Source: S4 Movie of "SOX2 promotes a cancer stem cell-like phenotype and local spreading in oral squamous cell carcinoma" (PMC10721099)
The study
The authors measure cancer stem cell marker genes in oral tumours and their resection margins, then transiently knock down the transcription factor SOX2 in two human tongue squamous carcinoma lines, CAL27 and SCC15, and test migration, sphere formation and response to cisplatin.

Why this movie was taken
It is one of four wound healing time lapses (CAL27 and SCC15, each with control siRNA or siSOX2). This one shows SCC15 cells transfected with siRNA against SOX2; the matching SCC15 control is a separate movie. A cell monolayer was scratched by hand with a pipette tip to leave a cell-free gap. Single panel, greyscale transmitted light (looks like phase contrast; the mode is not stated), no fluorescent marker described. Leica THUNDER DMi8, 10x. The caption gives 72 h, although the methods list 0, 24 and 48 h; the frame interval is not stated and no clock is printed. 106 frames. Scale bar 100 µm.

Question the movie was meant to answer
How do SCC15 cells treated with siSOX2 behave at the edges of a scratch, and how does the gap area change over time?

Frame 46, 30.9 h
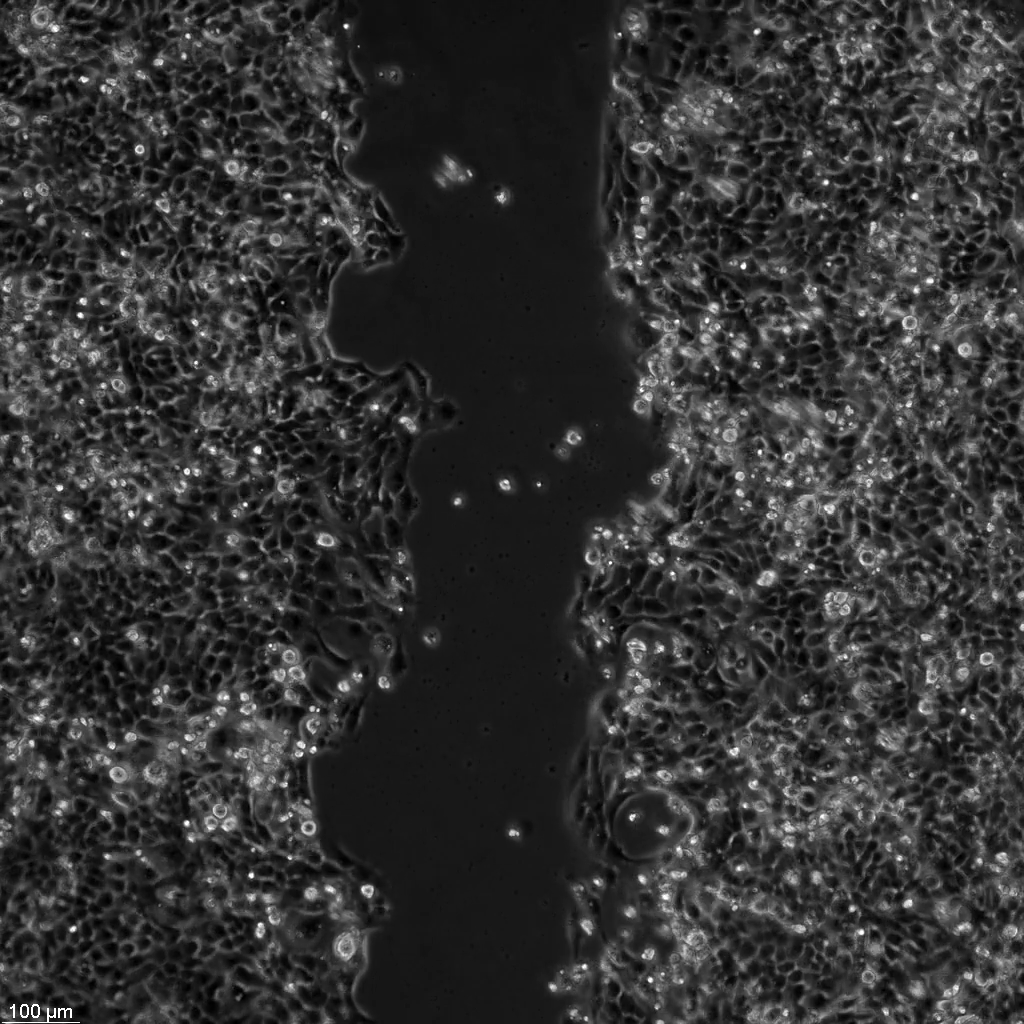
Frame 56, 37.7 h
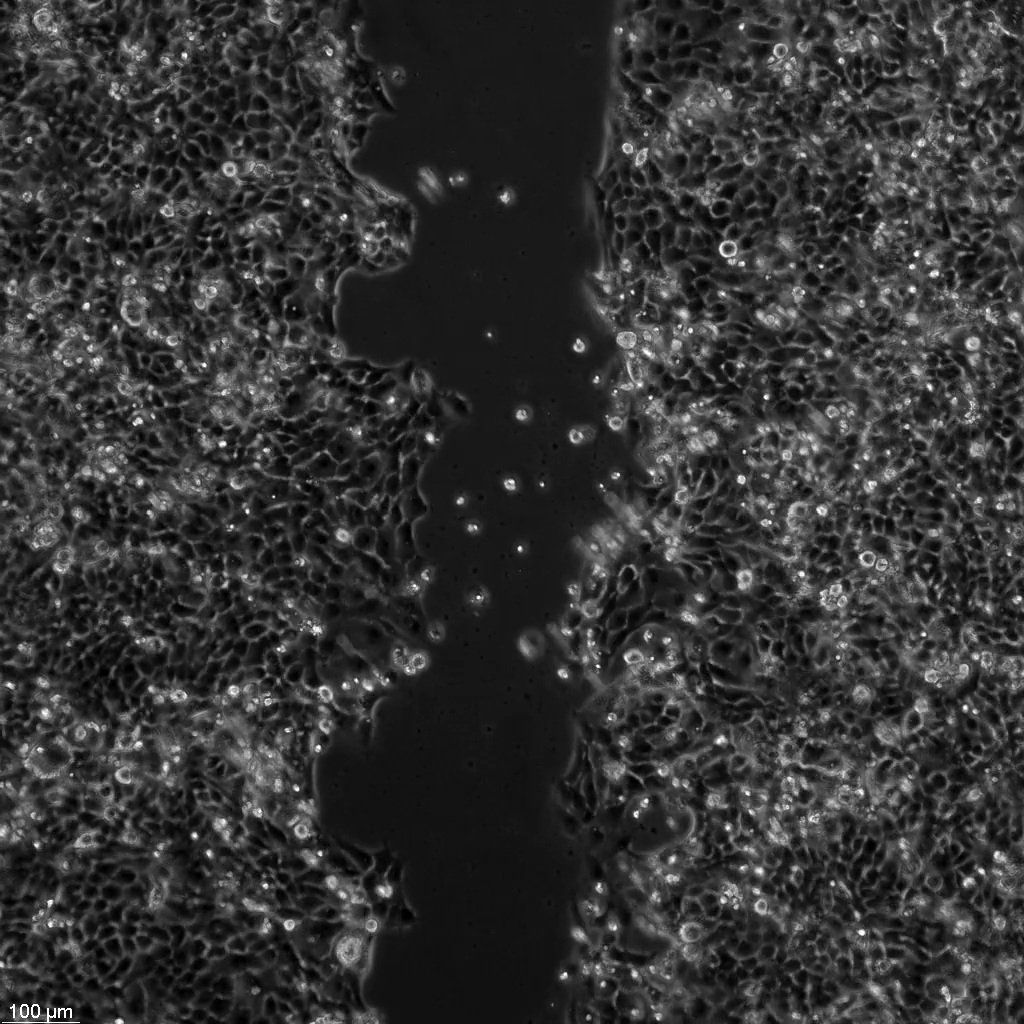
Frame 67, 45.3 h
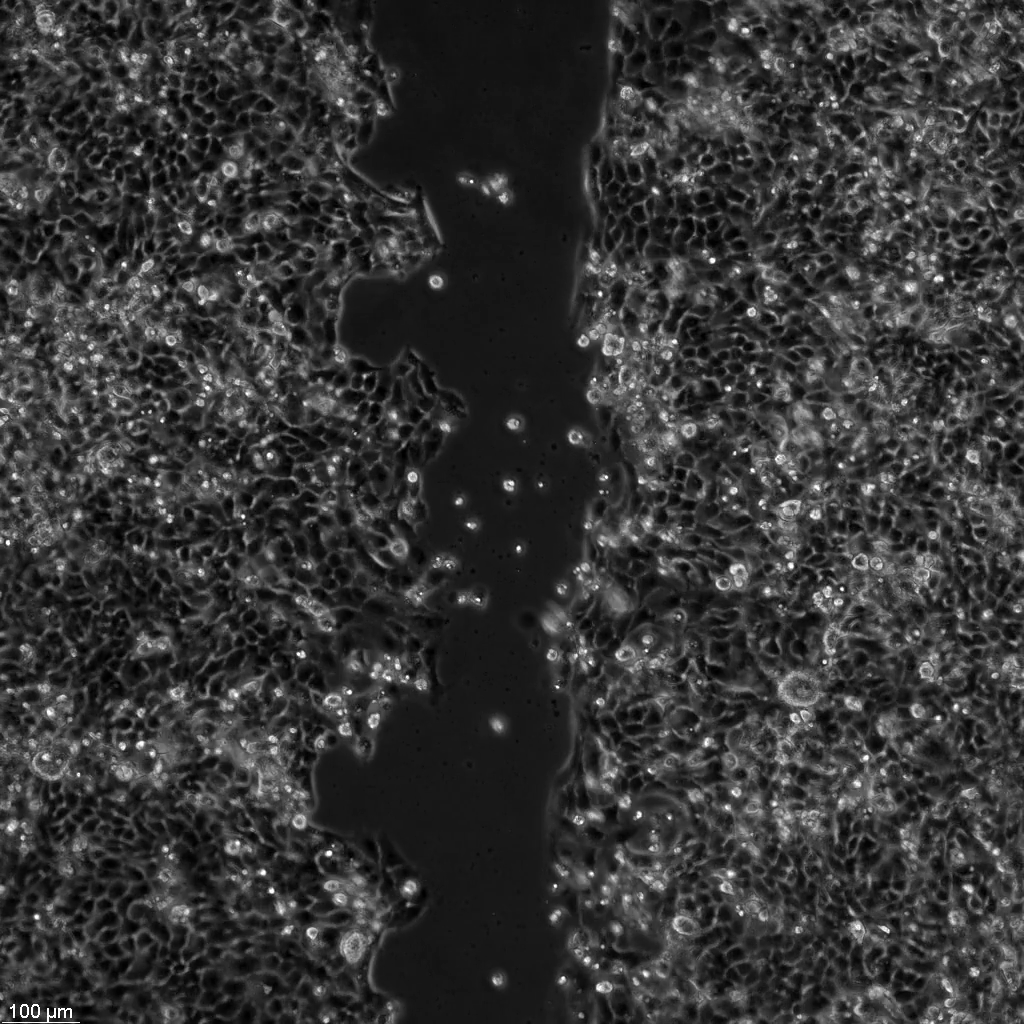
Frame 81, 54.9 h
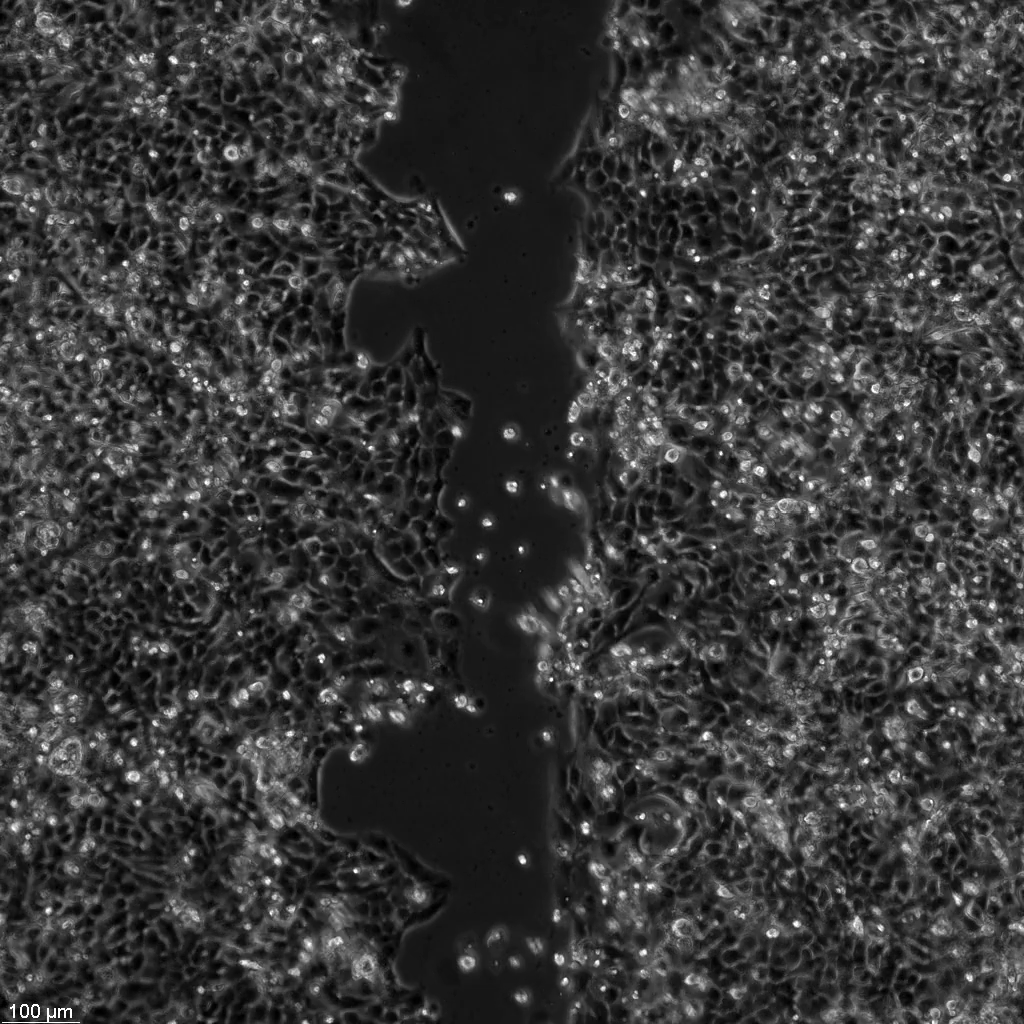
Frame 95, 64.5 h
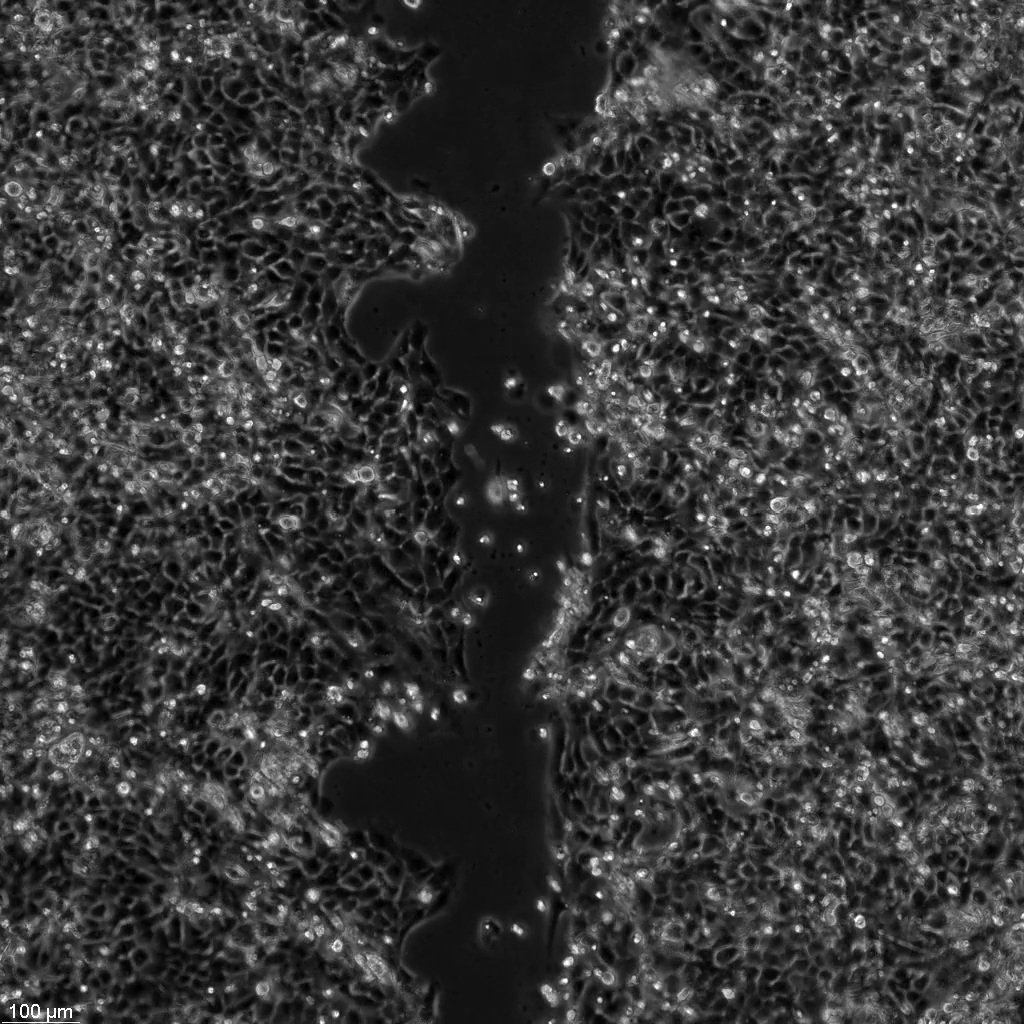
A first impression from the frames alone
The heaped margin's lower front nearly stops soon after the bridge forms and becomes a straight edge lined by cells lying along it. Seen: this stretch advances roughly 150 µm in the first 20 h by eye. After the bay is bridged (about 23 h) it straightens, its edge cells lie parallel to it, and it gains only a few tens of µm from about 30 to 72 h. Lobes higher on the same margin keep moving. Known: edge-parallel cells and straight smooth fronts can accompany a supracellular actomyosin cable and weak protrusion. Inference: joining the flanks may convert an active front into a tension-bearing, non-protruding one, so bridging gains area at once but costs later speed. This would be a local cause of slowing, separate from ageing medium or knockdown kinetics. A patch of poor substrate is the main alternative.

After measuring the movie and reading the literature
A wound edge slows after bridging a bay
One stretch of a closing scratch edge slows and straightens after cells bridge a small bay in it, but many unbridged rows of the same edge also slow, so this single movie cannot show that the bridge is the cause.

A scratch was made in a layer of SCC15 tongue cancer cells treated with siRNA against SOX2. After cells joined across a small bay in the lower right margin, the first reader saw this stretch straighten and almost stop, and proposed that bridging turns an active front into a tensed, non-protruding one. What would decide this is absent: there is one bridging event, no actin or myosin signal, no edge cutting, and 0 of 3 other wound movies with a comparable event.

The slowing and straightening are real. The flanks meet at frames 33-40. Speed falls from about 4.5 to 0.1-1.7 µm per frame, to under half in 9 of 9 lower row bins, and edge unevenness falls from 34 to 10 µm. Edge-parallel cells are visible at the bridge, but measured alignment does not step up at bridging and rises clearly only in the last dozen frames.

The slowing is not exclusive to the bridged stretch. On the same margin 8 of 14 unbridged bins also drop below half speed, 4 of them before the bridge is complete; 6 of 14 do not. Much of the pattern follows how far ahead each row is: leading rows later gain less (rho about -0.6; -0.66 and -0.82 without either bay stretch). This resembles published gaps in which prominent regions halt until neighbours draw level. But catch-up is clear in both windows on only 1 of 8 margins filmed, with one more in one window, and the left margin of this very movie roughens.

Catch-up also leaves something over. An all-rows fit predicted the lower stretch well, but that fit included another filled bay at the top. Fitted only to rows without a filled bay, the lower stretch falls 17-23 µm short in 9 of 9 adjoining bins, about one SD. That counts as one local shortfall. It could reflect bridging, local substrate or chance. The upper front, smooth and edge-parallel by frames 44-50, later grew lobes again, so such a state is not permanent.

The paper reports reduced migration and plots mean gap area, which shows overall slowing. Frame counts and figure panels make the hour labels doubtful, so frames are used. Seen: slowing, straightening and catch-up on one margin. Untested: any mechanism. The likeliest account is ordinary edge levelling on a background of slowing, with a minor possible contribution from the filled bay.

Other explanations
1. Bridging or bay filling itself leaves a weakly advancing, tensed front (about 20%). For: the shortfall of 17-23 µm beyond catch-up; both stretches where a bay filled, lower and top, slow most; edge-parallel cells by eye. Against: 8 of 14 unbridged bins also drop below half speed and 4 of 14 do so before the bridge is complete; no alignment step at bridging; the upper front went smooth and edge-parallel by frames 44-50 and grew lobes again by frames 84-106; early speed in bay rows is inflated by filling.
2. General slowing from crowding, medium or knockdown kinetics alone (about 20%). For: fronts slow on most margins. Against: 6 of 14 unbridged bins (y 290-465) keep more than half their speed; the middle still moves about 3.2 µm/frame at frames 41-61.
3. Poor substrate or scratch residue (about 7%). For: the left concave arc is nearly pinned, and a residue strip could give the local shortfall on the right. Against: nothing visible there; untested.
4. Measurement or clock artefact (about 3%). Drift is small; image correlation between frames keeps a similar baseline, with dips, which does not prove a uniform clock.

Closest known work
PMC4510701 (passages read), nearest: in micropatterned epithelial gaps, prominent regions halt until neighbouring lagging regions reach their level; crawling and actomyosin cable depend on curvature. Same: on the right margin leading rows pause and the edge levels. Differs: hand scratch in SCC15 siSOX2, phase only, catch-up on 1 of 8 margins in both windows. Left as new: only the possible extra local shortfall after a bay is bridged, seen once.
PMC12527913 (passages read): crawling at convex, purse-string at concave edges; no test of bay bridging in the passages read.
PMC4309897 (abstract opening only): supracellular contractility closes non-adherent gaps.
PMC10482382 (abstract opening only): curvature selects crawling or cable-driven movement.

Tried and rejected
My first conclusion, that the lower stretch has no residual slowing, depended on including the top bay rows in the fit; it is withdrawn after a check. The upper right margin was first treated as an unbridged control, but its top rows filled a bay; unbridged counts now use y 150-640 only. The claim of matching slowing times is dropped: times scatter from frame 26 to 89, and two bins never settle below half speed. Changepoint fits scatter too. Orientation: no step at bridging. Early drift patch failed after frame 51 and was replaced. Rows 650-720 late contain debris. S5-S8 are spheroids and were not opened.

